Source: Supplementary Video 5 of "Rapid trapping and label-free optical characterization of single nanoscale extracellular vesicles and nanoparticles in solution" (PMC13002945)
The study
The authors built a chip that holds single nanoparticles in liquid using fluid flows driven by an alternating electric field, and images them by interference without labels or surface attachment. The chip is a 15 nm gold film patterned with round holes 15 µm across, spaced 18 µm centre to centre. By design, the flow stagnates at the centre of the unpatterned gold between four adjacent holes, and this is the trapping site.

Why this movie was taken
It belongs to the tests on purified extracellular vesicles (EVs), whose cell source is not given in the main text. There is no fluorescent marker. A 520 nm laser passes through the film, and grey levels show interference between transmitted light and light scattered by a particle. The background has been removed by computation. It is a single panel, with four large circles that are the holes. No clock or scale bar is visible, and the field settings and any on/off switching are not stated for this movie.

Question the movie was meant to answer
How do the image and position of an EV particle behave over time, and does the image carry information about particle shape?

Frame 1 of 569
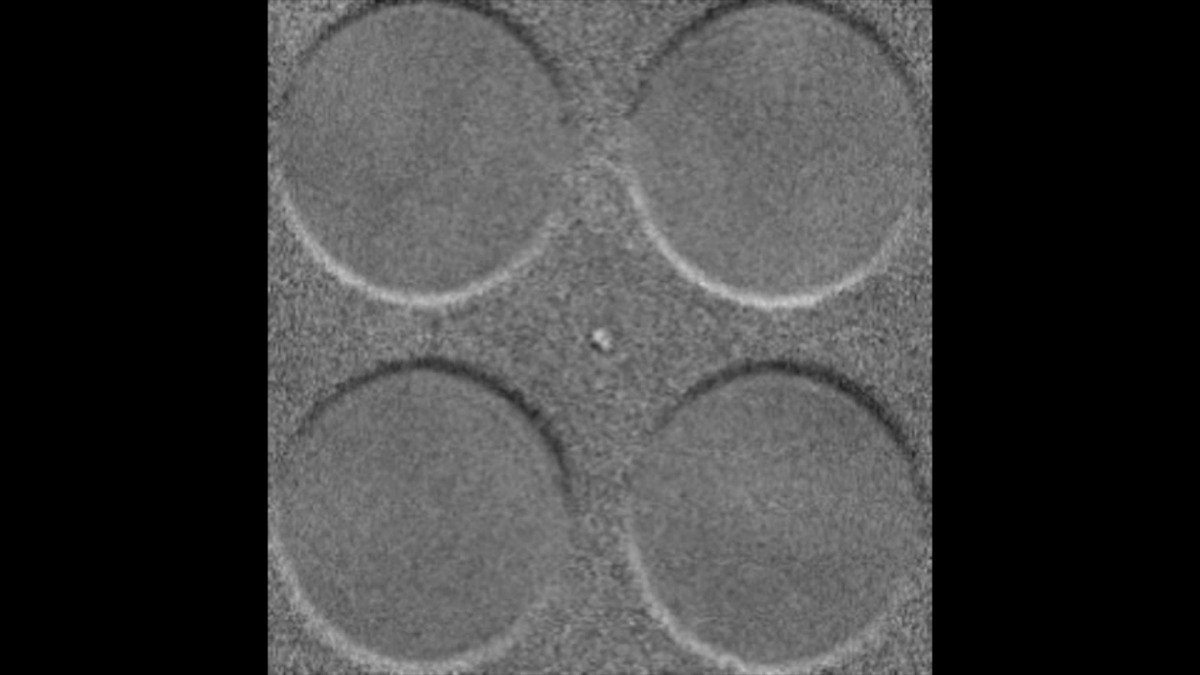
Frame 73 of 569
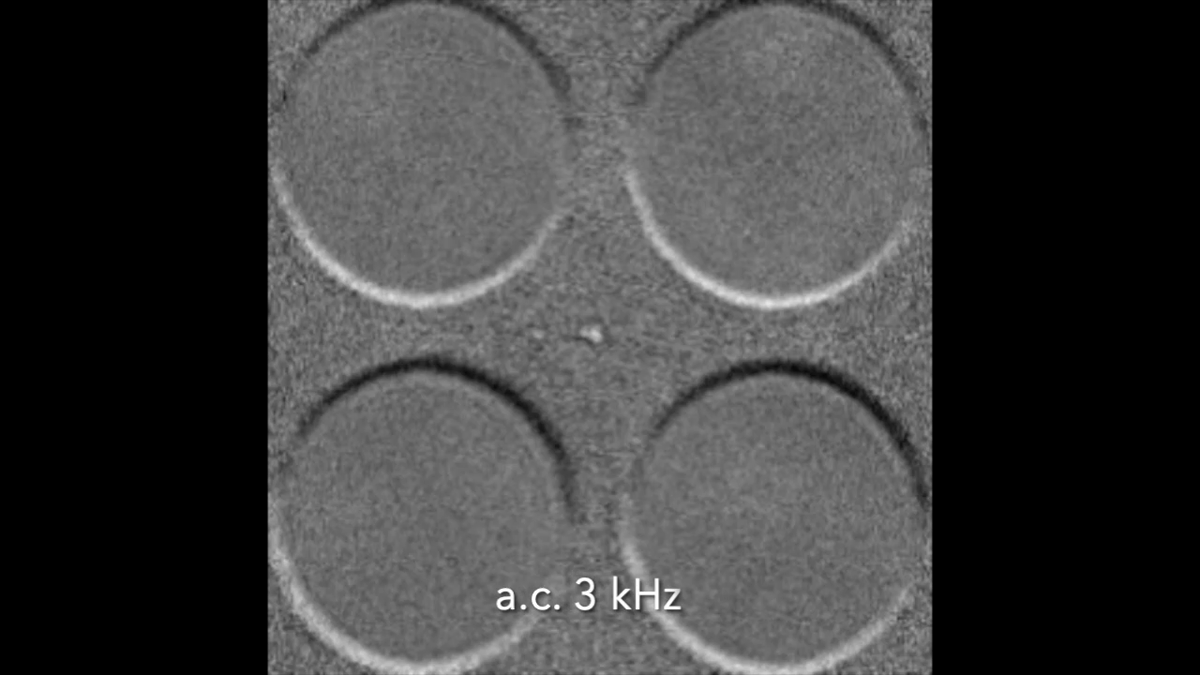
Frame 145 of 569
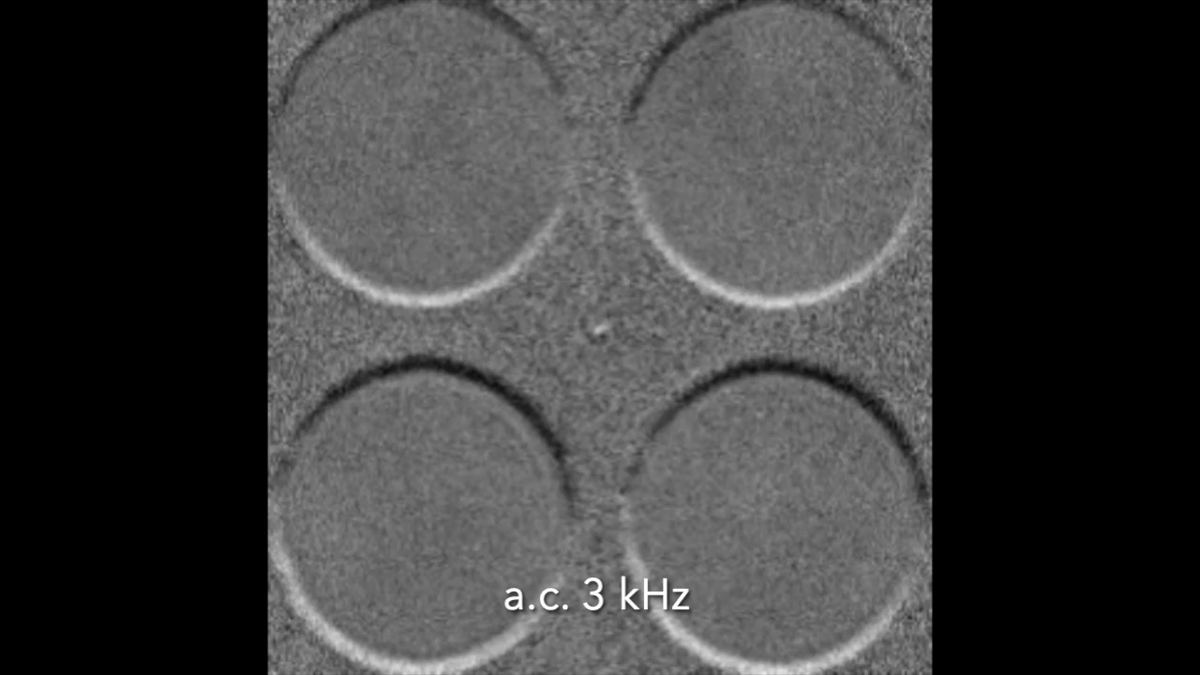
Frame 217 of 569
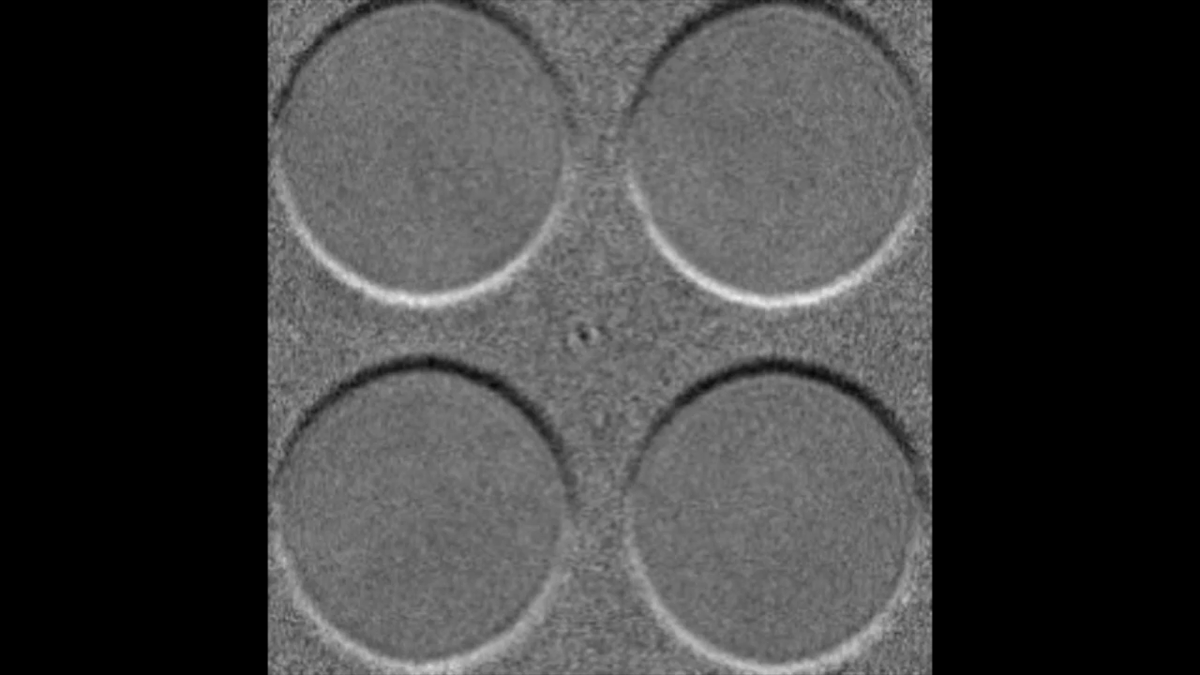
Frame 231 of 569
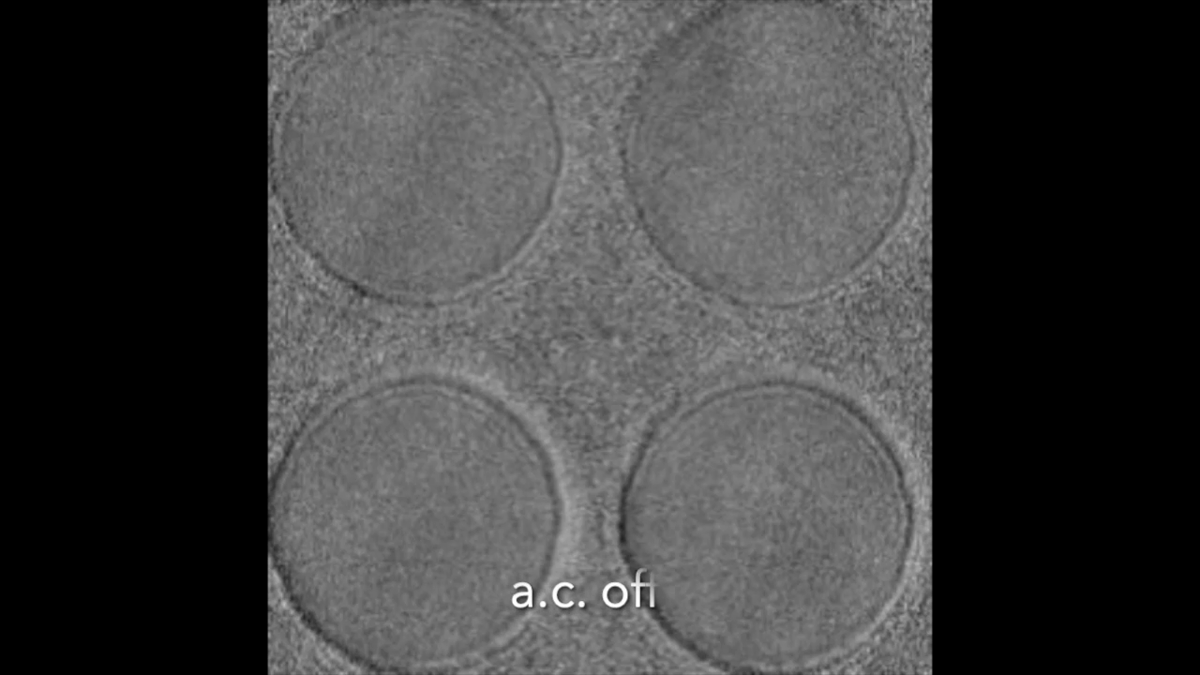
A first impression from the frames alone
Elongation seen in the trap disappears at release, as if a pair or an elongated particle were seen only under flow. Seen: the trapped image is bright and usually elongated with a changing axis. The earlier frame-by-frame reading gave elongation in about nine frames in ten. Around frames 211-217 it becomes a compact dark core with a partial ring, and at frame 241 a small round bright spot. Known: height relative to focus changes interference phase and blur, and two particles can share one electrokinetic trap. Inference: two vesicles held together may have separated, one elongated or soft vesicle may be aligned or stretched by the flow, or the shape signal may survive only at the trapped height. No second departing particle is clearly seen. A soft vesicle relaxing when the flow stops would be the most biologically novel reading, but it is the least supported.

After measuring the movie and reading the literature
Two-lobed trapped vesicle looks rounder after release
In one movie, a trapped particle looks like two spots about half a micrometre apart that turn at random, and in its clearest images after release it looks like one nearly round spot, but whether two particles came apart or the shape is merely hidden by a change of height is untested.

Two limits come first. This is one particle and one release, and no second particle was seen to leave. The test that would decide the matter, images of known pairs and single spheres at several heights, cannot be made from these files. The Fig. S7 image could not be opened.

The paper offers the movie as an irregular EV, perhaps two fused EVs, turning in the trap. That shape is real. In frames 1-206 the median aspect ratio is 1.96, against 1.21 for round spots on the same background. In 93% of 197 well-resolved frames a two-source fit finds unequal lobes 0.55 µm apart, and simulated pairs confirm the fit can measure this. The axis loses its direction over a few frames, which suggests random turning rather than steady spin. The one trapped EV measured in the companion movie stays round, at 1.12.

At frames 207-211 the image fades and reverses to a dark core, before the 'off' caption. In the 17 strongest bright released frames, the aspect ratio is 1.27 against 1.94, and two lobes appear in 5 of 17, near what noise gives. But these form only about four episodes, and choosing bright peaks may favour compact images. In the wider set of 63 frames, 51% are elongated, against 20% expected from noise. The shape is therefore reduced after release, not shown to vanish.

I lean slightly to two particles that shared a trap and parted (43%). In the single bead-pair event, a second bead arrives, the two look like a turning pair, and they drift apart. The same group has described two particles in a related trap, held by flow against dipole repulsion. Against this, nobody was seen leaving in frames 205-294, the wider search found nothing but had no positive control, and the lobe separation is steady.

One rigid particle, the authors' reading, is nearly as likely (40%). Steady separation and leftover elongation favour it, and the contrast reversal shows a change of height that could hide the shape. Flow stretching of a soft vesicle is very unlikely: the axis wanders, there are two lobes, and estimated flow forces are too weak.

What remains beyond the paper is small: the measured separation and the rounder image after release. The cause is untested. A turning two-lobed image in this trap does not by itself prove fused EVs.

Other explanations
1. One rigid asymmetric particle or fused pair, as the authors say, with shape shown well only at the trapped height (about 40%, close to the leading reading). For: steady separation, one tracked object throughout, contrast reversal showing a height change, residual elongation in weaker released frames. Against: the strongest bright released frames are nearly round, though a rigid pair in random orientation should look elongated in about 83% of frames (estimate, not simulated); bright contrast may recur at another height.
2. Imaging artefact: chip vibration, background subtraction, anisotropic blur (about 10%). For: shifting crescents on hole edges throughout, a dark lobe often flanking the particle. Against: crescents persist after release; axis memory of 2-3 frames; one trapped EV is round.
3. Soft vesicle stretched by flow and relaxing (about 3%). Against: wandering axis, two lobes, and viscous forces estimated at 0.001-0.03 of membrane bending (flow up to 450 µm/s from Fig. 2a; estimate). Not tested directly.
4. Other, such as a different particle replacing the first during the faint frames 225-237 (about 4%).

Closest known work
PMC10412615 (passages opened): nearest known result; same group, related electrohydrodynamic trap; two particles in one site at 2.5 kHz, one leaves at 3.5 kHz through dipole repulsion. Differs: a frequency change, not a switch-off, and fluorescence imaging.
PMC13002945 (source, passages opened): same movie; elongation and rotation in the trap, suggested fused EVs.
What is left as new: only the rounder image after release, with its measured lobe separation, in one particle.
Seen in search only, not opened: PMC10870763 (dual-angle interferometric sizing), PMC8076158 (rotation of small anisotropic colloids), PMC11428184 (AC electro-osmosis with induced dipoles).

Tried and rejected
Crescent near the bottom of frames 343-345: best read as the fading caption, not a second particle.
Repeated frames: none.
Single-bead aspect control: unusable, the tracker drifted to weak spots (20 frames, aspect ratio 1.45, 45% above 1.5). The tracked bead of the pair is display-saturated (aspect ratio 1.21, 31% above 1.5), so the bead event is used only by eye. There is thus no measured single-bead control.
First two-source fit failed on a coding error and was rerun.
I had first put the elongation in weaker released frames down to noise; the null does not support that (51% against 20%), so it now counts against the claim.
Particle size from diffusion: rejected, no frame rate is known.

